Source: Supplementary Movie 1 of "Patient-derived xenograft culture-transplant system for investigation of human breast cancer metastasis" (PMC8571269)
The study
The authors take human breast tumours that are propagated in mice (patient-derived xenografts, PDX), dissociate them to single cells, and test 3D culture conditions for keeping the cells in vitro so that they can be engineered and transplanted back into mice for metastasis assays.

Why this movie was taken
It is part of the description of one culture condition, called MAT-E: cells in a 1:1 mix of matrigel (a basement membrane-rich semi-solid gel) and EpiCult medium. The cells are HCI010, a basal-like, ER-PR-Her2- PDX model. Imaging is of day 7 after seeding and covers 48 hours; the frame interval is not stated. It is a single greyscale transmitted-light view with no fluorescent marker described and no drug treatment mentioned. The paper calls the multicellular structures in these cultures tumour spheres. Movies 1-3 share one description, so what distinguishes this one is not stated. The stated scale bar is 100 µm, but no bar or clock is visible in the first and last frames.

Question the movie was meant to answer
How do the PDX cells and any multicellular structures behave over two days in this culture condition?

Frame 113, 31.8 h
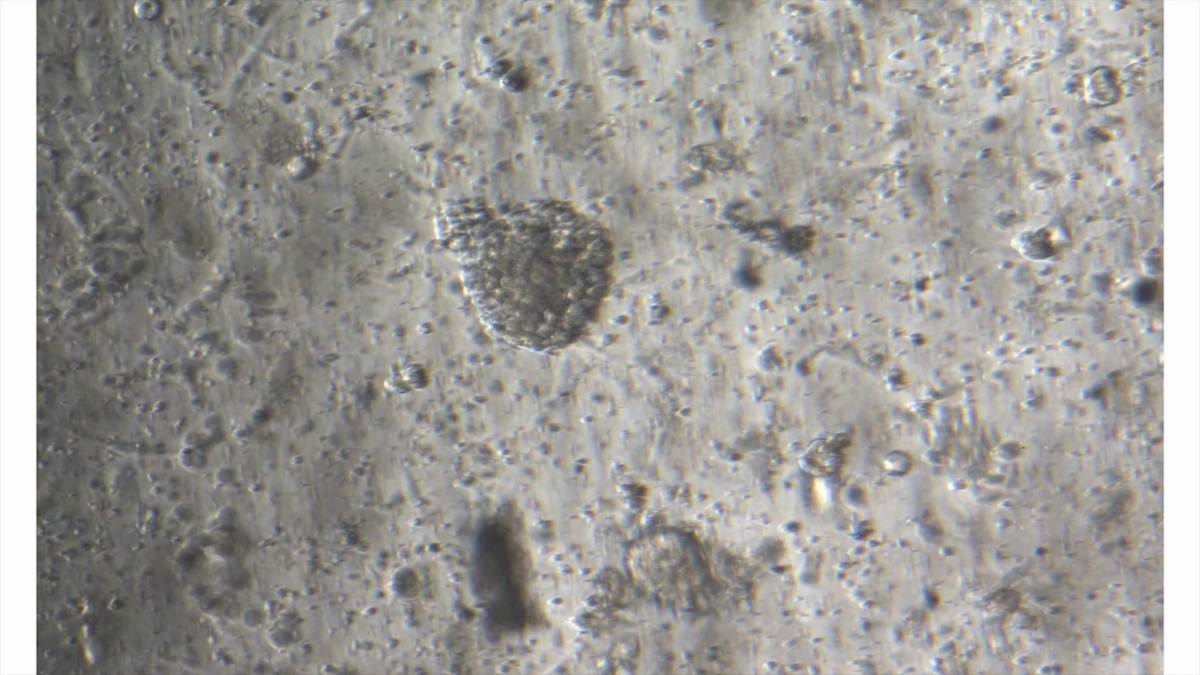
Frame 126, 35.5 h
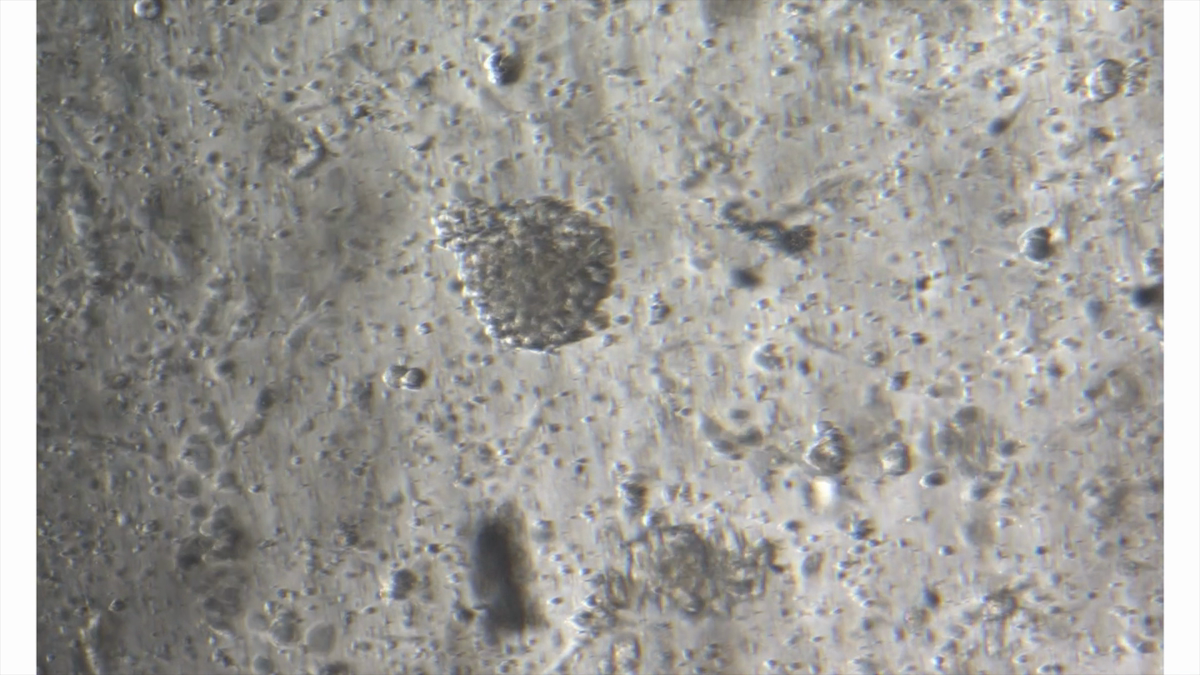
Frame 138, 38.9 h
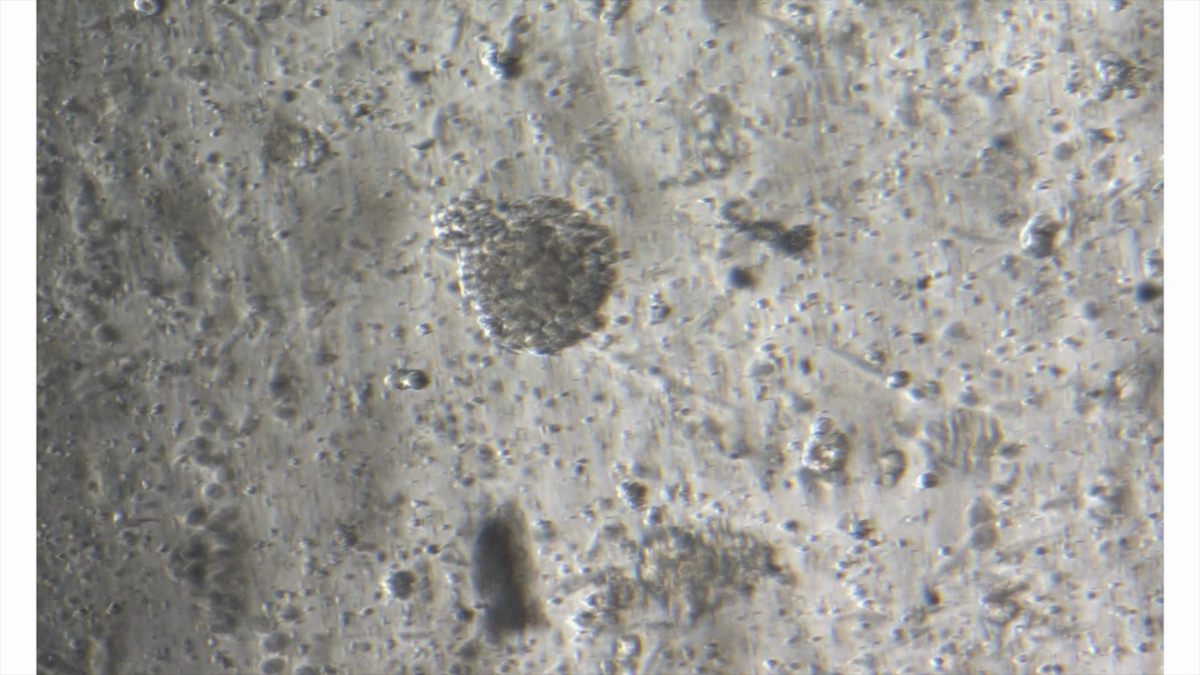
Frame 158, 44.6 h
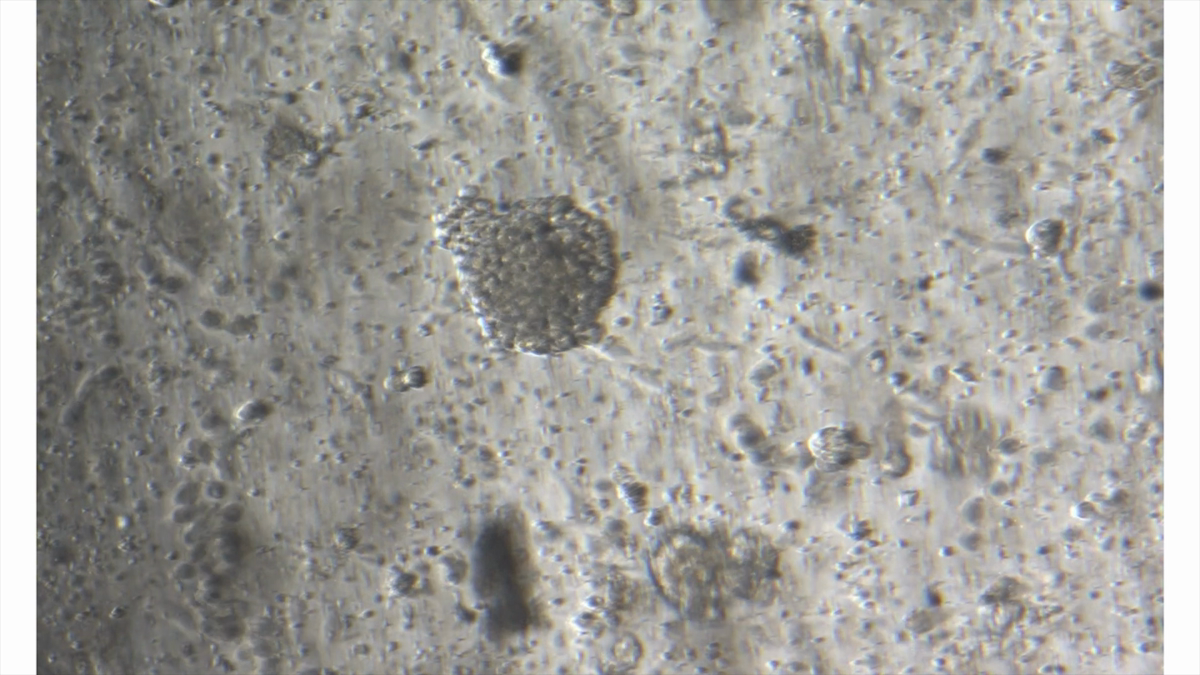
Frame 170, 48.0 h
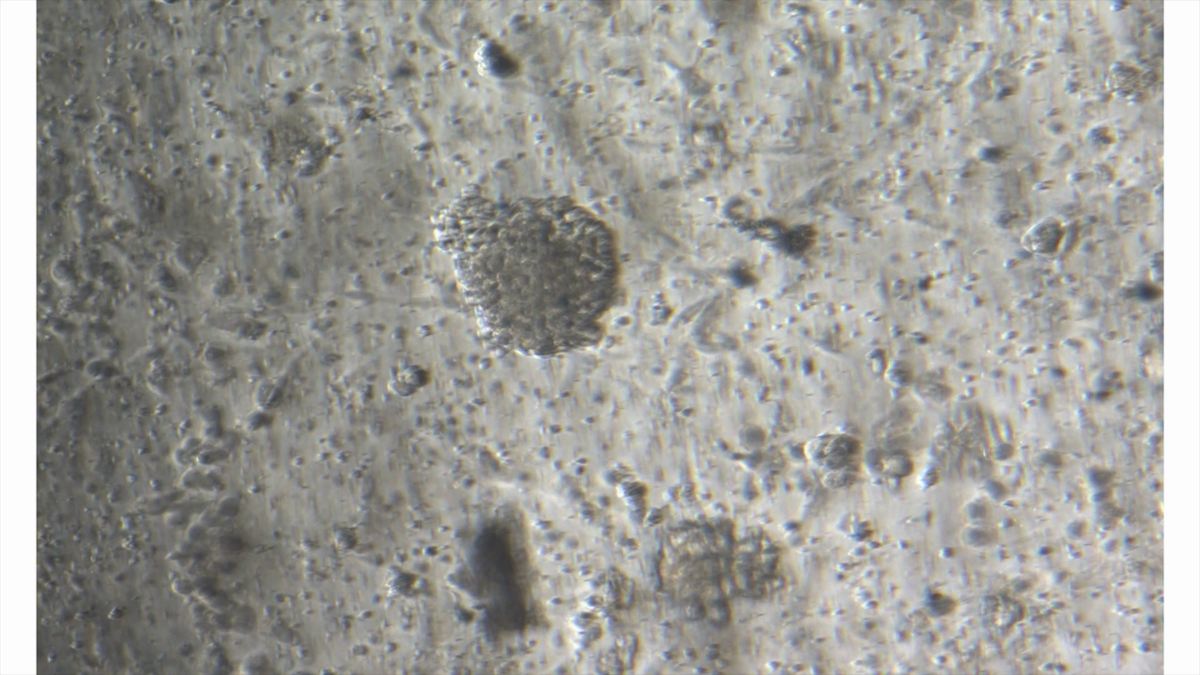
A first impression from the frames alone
Straight oblique bands appear in the gel around the larger sphere after about 38 h and persist. The notes do not mention a broad, faint oblique band that runs from near the dark rounded body above the larger sphere toward the sphere's right shoulder. I make it out from about 38 h to 48.0 h. From about 41 h, thin lines also run between the sphere and the debris to its right, and from about 38 h straight lines extend from its lower right. Most slender processes in this movie change within one to three hours, so a band lasting about ten hours stands out. It could be a strain band or wrinkle in the gel made by a growing or pulling sphere, a matrix track used by crawling cells, or one large flat cell out of focus. Matrigel has little fibrillar collagen, so tension lines would be unexpected unless cells deposit matrix. The band is low contrast, so its nature is inferred.

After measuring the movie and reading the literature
Late "gel bands": probably shading and crawling cells
A faint oblique band does form beside one tumour sphere late in the movie, but its cause could not be tested and it looks most like slow out-of-focus shading, while the three straight line routes checked near the sphere were all in use or visible before the reported start, two of them as passing slender cells.

The question was whether a growing tumour sphere in Matrigel makes straight strain bands in the gel late in the movie. The test that would settle the band's nature, a z-stack or reflectance image, does not exist here; its cause stays inferred.

One broad oblique band exists. Subtracting middle from late frames leaves a dark strip about 150 px long, from below the dark rounded body to the sphere's right shoulder. It deepens gradually, passes half-way near frame 119 (33-34 h, earlier than the reported 38 h) and lasts to the end. Two diffuse dark patches were already there and join.

How unusual is it? It is darker than all 250 sampled windows, narrowly, and the local rate of change doubles as it forms. On the other hand it is 10th in area of 20 elongated changes in the same image, and shading changes elsewhere reach 8.5 in this movie and 8.4 in the sister movies against 6.0 in the band. No band of this kind was seen beside the spheres in the other two movies.

Strain was tested by following gel texture. Outward motion near the sphere does increase while the band forms (median +0.04, +0.81, +0.37 px in successive intervals at 130-200 px), which speaks for some pushing. But the rise extends to 200-300 px, the motion in the band region equals that of the field (1.29 against 1.26 px), nothing pulls along the band, and sphere area has no step. A local strain band is therefore not supported, though mild compression is not excluded. A worn track is not supported either, but that test is weak, because the same detector found only one passage on a visibly busy route. A thin cell sheet out of focus remains open: slender cells lie parallel to the border after frame 147.

The lines are simpler. All 3 routes examined predate frame 136, and 2 of 3 carry slender bodies that arrive and leave from early in the movie. The third stays about 11 h, is attached to a small cell and fades. Whether these cells are human tumour or mouse cells is untested.

The source paper presents the movies only as sphere growth. Trail-following by breast cancer cells is already published (PMC9091308), and in gels with 50% Matrigel breast epithelial structures stay round without strong fibre alignment (PMC3972096).

Verdict: one real, low-contrast band, most likely out-of-focus shading (about 60%), and lines that are mostly motile cells. Nothing is claimed as new.

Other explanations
A. Strain band or wrinkle made by the sphere, about 12%. For: gel texture moves outward near the sphere, and this motion is larger in the interval when the band forms: median radial displacement at 130-200 px is +0.04 px (frames 80-90 to 112-120), then +0.81 (to 136-144), then +0.37 (to 160-168); at 85-130 px +0.51, +0.94, +0.74. A small sideways gradient crosses the band (about 0 px left, about 1.5 px right). Over the whole movie the near-sphere shift is about +4.0 px, although only 335 of 1008 patches matched. Against: the same rise is seen out to 200-300 px (-0.31, +0.69, +0.35), so it is field-wide and not concentrated on the band; direction is outward, not pulling; band-region motion (48 patches, median 1.29 px) equals the field (1.26 px); sphere area has no step at onset (18805, 19097, 19409, 19552, 19829 px at frames 110, 120, 125, 136, 145; rough segmentation). Compression by pushing is weakened, not excluded.
B. Large flat cell or thin cell sheet out of focus, about 20%. For: thin cells lie parallel to the lower-left border at frames 147-170 and a flat cell crosses the upper band at 128-132. Against: no outline or advancing front for the whole band. Not separable in one focal plane. This was one of the first reader's three options and stays open.
C. Track worn by crawling cells, about 8%. Against: 1 activity peak on the band axis before onset (frame 105) and 0 on its lower-left edge. But this test is weak: the visibly busy lower-right route also gave only 1 peak.
D. Global focus or lamp jump: specks stay sharp, drift at most about 1 px, mean brightness 151-155; disfavoured.

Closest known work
PMC9091308 (opened by keyword), nearest: MCF10CA breast cancer cells leave hyaluronan-coated vesicle-rich trails that followers use. Same: repeated use of routes. Differs: labelled cell line, tracking and enzyme test; no optical band. PMC3972096 (opened by keyword): MCF10A in collagen with Matrigel; in 50% Matrigel structures stayed spherical without strong fibre alignment. Differs: contains collagen I. PMC10980809 (opened by keyword): microtracks guide migration; engineered gels. PMC6964905 (opened by keyword): H1299 cells align collagen in mixed gels. Left as new: nothing claimed; only slender-cell routes in a PDX Matrigel culture, undescribed in the source passages read.

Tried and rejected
Projection on the late-minus-mid pattern gave half-times of 126-128 for the band and two control regions but is partly circular, so not used; the 20-frame change measure replaced it. Motion-path maps of neighbouring quarters agree above shifted controls (main r 0.33-0.41, null max 0.09; first-last 0.18; Movies 2-3 0.35-0.40 and 0.14-0.15), consistent with re-used routes, but fixed flickering specks may add to it, so not claimed. Row-minimum tracking of the band locked onto debris. One combined script returned nothing and was split. Peak detection gave only 1 peak on the lower-right route, where several passages are visible, so it under-counts and weakens the track test. My first version said sphere and gel showed no change at onset; the gel's outward motion does rise then, and this is now reported.

